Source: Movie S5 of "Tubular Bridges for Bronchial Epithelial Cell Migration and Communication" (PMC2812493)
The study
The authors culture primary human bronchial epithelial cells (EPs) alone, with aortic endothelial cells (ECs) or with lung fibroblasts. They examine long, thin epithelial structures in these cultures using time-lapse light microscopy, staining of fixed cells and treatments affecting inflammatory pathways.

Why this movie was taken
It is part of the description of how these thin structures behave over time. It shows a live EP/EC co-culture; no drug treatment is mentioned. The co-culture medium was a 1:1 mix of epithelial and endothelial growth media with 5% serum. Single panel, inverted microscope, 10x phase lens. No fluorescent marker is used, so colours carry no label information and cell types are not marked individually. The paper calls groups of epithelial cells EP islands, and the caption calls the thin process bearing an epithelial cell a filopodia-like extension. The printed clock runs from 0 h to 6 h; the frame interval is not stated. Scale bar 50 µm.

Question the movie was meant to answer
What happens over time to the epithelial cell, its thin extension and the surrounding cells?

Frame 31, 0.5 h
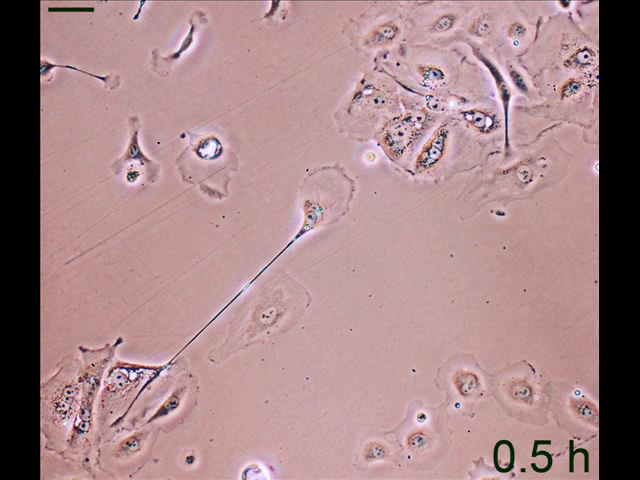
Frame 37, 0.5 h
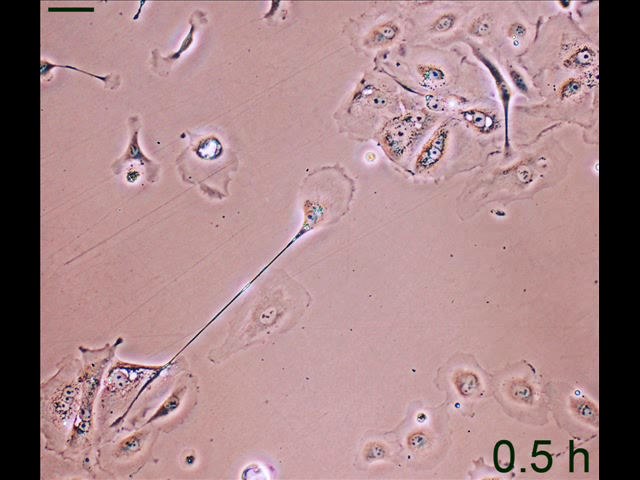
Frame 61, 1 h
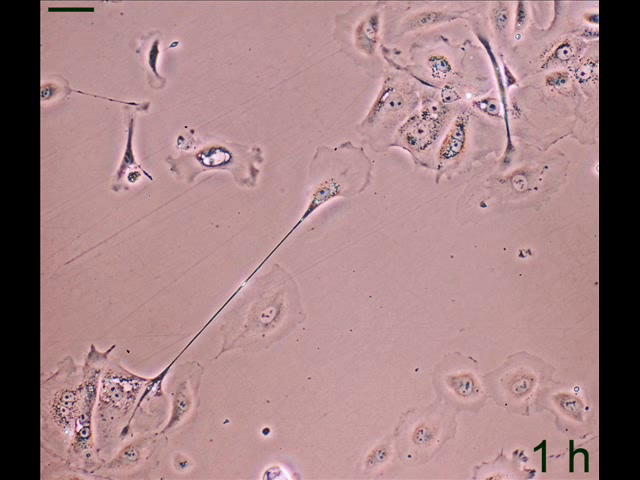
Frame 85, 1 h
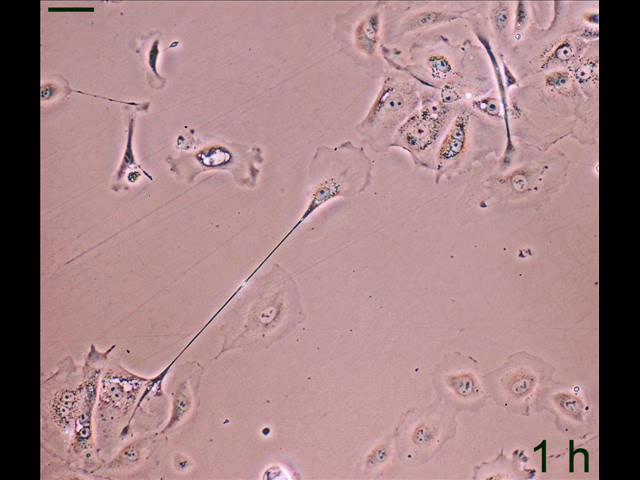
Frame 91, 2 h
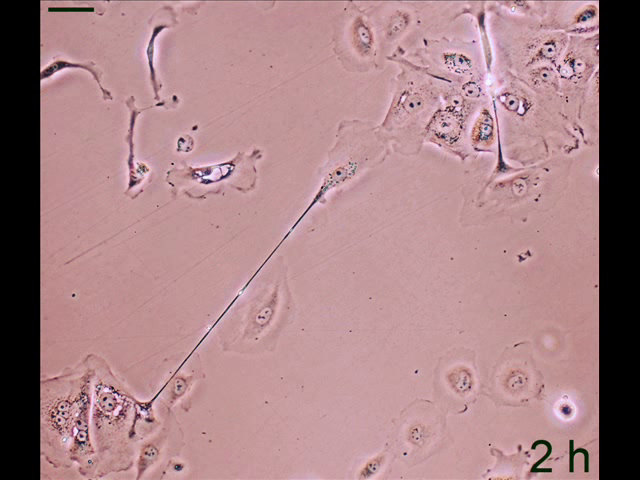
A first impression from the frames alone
The central bead keeps nearly the same fractional position, so most visible length gain is on the home side of it. Rough contact-sheet estimates put the central bead about 0.54-0.62 of the way from home base to cell at every time point from 0.5 to 6 h, although the tether more than doubles in length. From 1 to 6 h the home-side segment grows from about 125 to 280 µm and the cell-side segment from about 105 to 170 µm. If this is one bead fixed in the strand, length was not added mainly at the cell end, which conflicts with my notes and summary. The strand may stretch almost uniformly, material may come largely from the home side, or the bead may be a joint between two processes of different calibre. The thicker home-side strand at 5-6 h fits a joint or a home-side supply. A bead sliding along the strand, or mistaken identity between sparse images, could give the same result. The bead barely moves over the substrate from 0.5 to 3 h, so a weak early attachment is also possible, but it swings sideways with the strand from 5.5 to 6 h.

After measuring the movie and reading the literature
Cell tether probably lengthens near the moving cell
A bright bead does stay just past the middle of one lengthening cell tether, but a second bead and the strand's hidden tail on the home island suggest that most length is gained near the moving cell, while the home side at first only looks longer because strand already lying on the island is uncovered.

The tests that would decide where strand is added, bleached marks or dense imaging, cannot be run on these files. What follows rests on one strand in S5 and one in S6.

An epithelial cell walks away from its home island trailing a strand that lengthens for six hours. The first reader noticed that a bright bead stays slightly past the middle, and wondered whether length is added on the home side or all along.

The observation is right. There are 11 separate images, registered to within a pixel. The bead lies 0.55-0.62 of the way to the cell from 0.5 to 6 h; from 1 to 6 h its home side grows from 137 to 280 µm and its cell side from 107 to 175 µm.

The interpretation is not supported, because of two features left out. First, the visible base is not the strand's end. Early on, a dark tail runs over the island, and as the island edge recedes the tail shortens. From tail tip to bead the distance is 196-220 µm from 0.5 to 3.5 h, while the visible home side grows from 121 to 186 µm. The early home-side gain looks like uncovering, if the tail is the same strand.

Second, other beads move relative to this one. A cell-side bead keeps 68-86 px from it to 4 h, which argues against uniform stretch, then comes to 28 px at 5 h, and one bead remains at 5.5 h. A small home-side bead closes on it by 3.5 h. From home end to the cell-side bead the distance is 288 µm, SD 10, while the part beyond grows from 13 to 175 µm.

Several measurements go against a simple account. Without the tail, base-to-cell-side-bead rises from 195 to 283 µm by 4 h. After 4 h the two beads give opposite answers. The distal part loses contrast from 2 to 4 h, so local stretch is possible. Gain near the cell is thus likelier than not early, and even odds over six hours.

In S6, two beads stay 34-35 px apart in five of six images and 135 of 149 px gained lie on the cell side, though home-to-bead varies from 106 to 135 px. The constant fraction does not repeat there.

The paper, as far as I read it, describes moving blebs and lengthening bridges without measuring this. Moving, coalescing puncta are known on retraction fibres. This is a new case of a known kind.

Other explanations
1. Uniform stretch: predicts all bead spacings grow in step. Against: C-D is 68-86 px from 0.5 to 4 h, then falls to 0. For: C-D rises between 0.5 and 1 h, and contrast of C-D and distal parts falls with time. About 0.05. Stretch confined to the part beyond D is not excluded and gives the same lengths as pay-out from the cell.
2. Supply from the home island: early, contradicted by nearly constant tail-to-C if the tail is the strand. For 4-6 h it survives if C is the fixed mark: base-to-C gains 66 px, C-to-cell 11 px; D would then have slid towards home. About 0.2 overall.
3. C is a joint between two processes: for, contrast depth falls from 116 home-side to 58 beyond C at 4 h. Against, at 2 and 2.5 h the part beyond D is darker than the home side (152 against 133; 124 against 106). Width is 1.5 px on both sides, resolution-limited, and focus alters contrast. About 0.15; compatible with the best explanation.
4. Mistaken bead identity: not excluded from 4 to 5.5 h, about 0.25 for that step; less likely before.
5. Drift, scaling or repeated frames: registration 0 to 1 px; repetition only limits samples to 11. About 0.01.
6. Weak early attachment of C to the substrate: C moves slowly at 0.5-3 h, but a strand held at its home end gives the same. Not separated.

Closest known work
Nearest opened: PMC9950420 (matched passages): on retraction fibres of migrating cells small puncta move along the fibre and coalesce into swellings. Same: mobile, merging swellings on a strand behind a migrating cell. Differs: retraction fibres and migrasome formation, not a long bridge between islands.
PMC2812493 (source, opened): moving bleb and bridge lengthening; no segment measurement found.
PMC13237313 (opened at matched passages): nanotube formation by cell dislodgement. Differs: no site-of-growth measurement in passages read.
PMC9806176 (opened at matched passages): urothelial nanotubes; nothing on bead position or merging in passages read.
PMC7018976 and PMC6334941 (search abstracts only): theory of beaded nanotubes and of bodies moving in tethers.
Left as new: segment lengths between beads in two airway-cell strands.

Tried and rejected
Phase correlation gave unusable correlation values and cell-driven shifts; replaced by scratch matching. Automatic peak finding mixed beads with halo peaks, so beads were chosen by eye. Half-depth width was 1.5-1.8 px everywhere, so calibre is unresolved; contrast depth differs but is confounded by focus. Automatic peaks in S6 were confused by a passing cell; beads were read from strips and the 4 h image left out of spacing. A search on towed axon growth gave no close match. Not testable here: bead identity between images, tail continuity, source of added length.

